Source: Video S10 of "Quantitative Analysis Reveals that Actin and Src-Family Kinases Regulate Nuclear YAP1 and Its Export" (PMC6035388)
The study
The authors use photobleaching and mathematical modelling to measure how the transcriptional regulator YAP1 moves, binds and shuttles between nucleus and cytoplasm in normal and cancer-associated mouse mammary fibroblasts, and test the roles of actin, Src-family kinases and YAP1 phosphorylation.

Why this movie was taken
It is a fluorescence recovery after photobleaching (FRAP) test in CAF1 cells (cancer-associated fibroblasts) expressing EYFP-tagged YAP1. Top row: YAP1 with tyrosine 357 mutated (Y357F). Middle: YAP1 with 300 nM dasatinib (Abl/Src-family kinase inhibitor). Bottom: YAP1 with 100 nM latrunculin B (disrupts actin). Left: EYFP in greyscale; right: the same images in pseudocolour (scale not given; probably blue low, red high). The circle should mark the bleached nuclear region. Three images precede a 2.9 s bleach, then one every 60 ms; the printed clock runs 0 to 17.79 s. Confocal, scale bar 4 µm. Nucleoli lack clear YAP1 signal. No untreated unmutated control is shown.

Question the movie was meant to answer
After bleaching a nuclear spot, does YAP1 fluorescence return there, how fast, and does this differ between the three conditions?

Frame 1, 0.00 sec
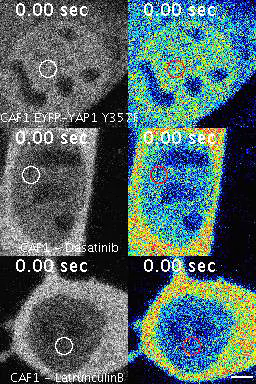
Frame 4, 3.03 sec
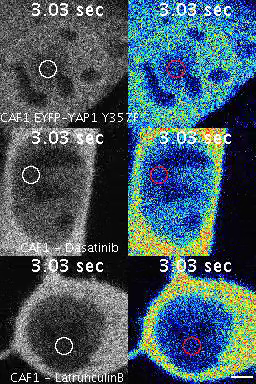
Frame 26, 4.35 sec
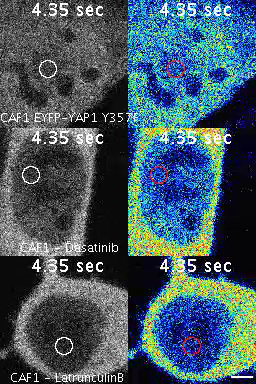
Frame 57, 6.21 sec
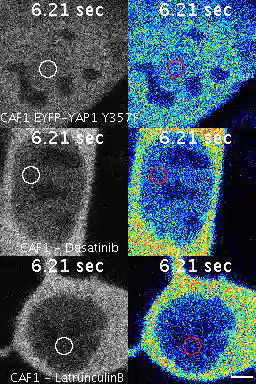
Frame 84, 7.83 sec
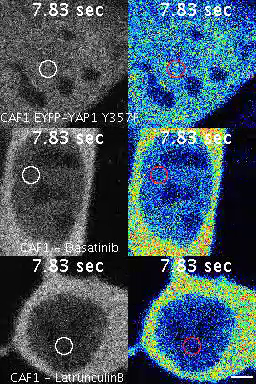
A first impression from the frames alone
The bleach leaves a distinct spot in Y357F but a blurred, one-sided loss in both drug-treated nuclei. Seen in frames: in the first post-bleach image the Y357F circle is clearly darker than its surroundings (about 0.55 of the signal fraction left just outside). In the dasatinib and latrunculin nuclei the circle keeps about 0.9 of that fraction, so half the nucleus is dimmed without a clear spot. Earlier comparison with other movies of the study: untreated wild-type YAP1 gave about 0.63, the TEAD-binding mutant S94A 0.85–0.94 and free EGFP 0.97. Inference: during the 2.9 s bleach, YAP1 in the drug-treated nuclei spread like a weakly bound protein, so both drugs may loosen chromatin (TEAD) binding while Y357F keeps it. This initial profile may report binding better than the recovery half-time.

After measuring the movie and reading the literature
Two drugs blur the bleach mark on YAP1
In the one cell shown per condition, bleaching leaves a sharp dark spot for Y357F-mutant YAP1 but a smeared one after dasatinib or latrunculin, as for YAP1 that cannot bind TEAD; the paper already plots the shallower drug bleach for 29-30 cells and explains it by looser chromatin binding.

First, the limits: there is one cell per condition, no drug-plus-S94A test, and bleach dose and nuclear thickness are unmatched. The blur is measured; its cause in these cells is not.

YAP1 in the nucleus alternates between wandering and briefly holding on to chromatin, mainly through TEAD. A 2.9 s bleach marks molecules passing through a circle. Held molecules leave a dark spot; free ones carry the mark away before the first image.

The first reader saw a spot in Y357F but not with dasatinib or latrunculin. The pixels agree. Signal in the circle relative to just outside is 0.60 for Y357F, 0.92 with dasatinib and 0.94 with latrunculin, with non-overlapping 5-95% ranges over 162 analysis settings. Control cells line up: 4 of 4 wild-type or 5SA cells are sharp, 2 of 2 S94A cells and EGFP are blurred. 'One-sided' is not directional; the spots are off-centre.

A dim nucleus does not suffice: NF1 wild type is equally dim but sharp. Nor does shape: the same simulated protein gives nearly the same ratio in five outlines.

Looser binding is the best explanation, and it is the paper's. It states that both drugs raise dissociation, citing this movie, and Fig 6D,F plot the shallower bleach in 29-30 cells. S94A in CAF1 looks alike.

Several results went against a simple version. The dasatinib cell recovers at 0.25 per second, no faster than Y357F (0.30) or wild type (0.29); latrunculin is faster against the far reference only. NF1 wild type, whose published dissociation is close to dasatinib's, is sharp. In simulation, doubling dissociation barely blurs the spot, whereas a smaller bound pool does. So the reader's idea that the first profile tracks binding amount better than recovery time is plausible, and my earlier claim that it follows dissociation rate is withdrawn.

Yet the paper's fitted bound shares run the other way: of nuclear YAP1, 19% for Y357F, 24% dasatinib, 45% latrunculin (from Fig 6I). Either these three cells are unrepresentative, the simulation is too simple, or those shares are off. Published rates do reproduce some of my measurements, including the dasatinib ratio, and fits shift with assumed diffusion, so this stays a lead. 'Y357F keeps binding' is therefore undecided, and TEAD as the lost partner is inferred, consistent with later single-molecule work.

Verdict: real, and in the source paper for the drugs; the Y357F curve is in a supplement I could not open.

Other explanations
1) Dim nucleus under unbleached bright cytoplasm: probably partial; NF1 wild type is as dim before bleaching (70 vs 72 and 58) and sharp (1 of 1). About 8%.
2) Nuclear outline and spot position: rejected in 2D; identical settings give in/out within 0.03 across five outlines in 18 of 18 settings. 
3) Bleach dose or nuclear thickness: not excluded. Fourfold dose moves in/out by up to 0.13 with no binding and up to about 0.2 with binding. About 7% as sole cause.
4) Faster free diffusion, binding unchanged: not separable; D and bound share trade off. About 5%.
5) Display scaling or ring: ring excluded, late ratio returns to about 1. <2%.

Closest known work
Nearest: PMC6035388 (source, opened): same cells, drugs, plotted shallower bleach, and looser chromatin binding. Left as new: only the lead that first-image contrast ranks conditions differently from the paper's bound shares. 
PMC12293108 (opened, passages): single-molecule tracking in HeLa, S94A almost entirely mobile, TEADs a major determinant of YAP mobility; my keyword search found no latrunculin or dasatinib experiment. 
PMC6451077, PMC5910415 (abstracts only): FRAP models including binding during bleaching, or geometry and bleaching inhomogeneity; not YAP.

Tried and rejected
My first statement that the blur follows dissociation rate rather than bound share is withdrawn: simulation, the dasatinib recovery rate and NF1 wild type all went against it. Directional loss: no more than in controls. Nuclear outline and spot position: negligible in 2D. One bound share per panel: not identifiable, best fit for latrunculin runs 0 to 0.45 and dasatinib 0 to 0.3 as D goes 5 to 20; CAF1 wild type fits poorly, rmse 0.06-0.07. Literature searches found nothing closer.

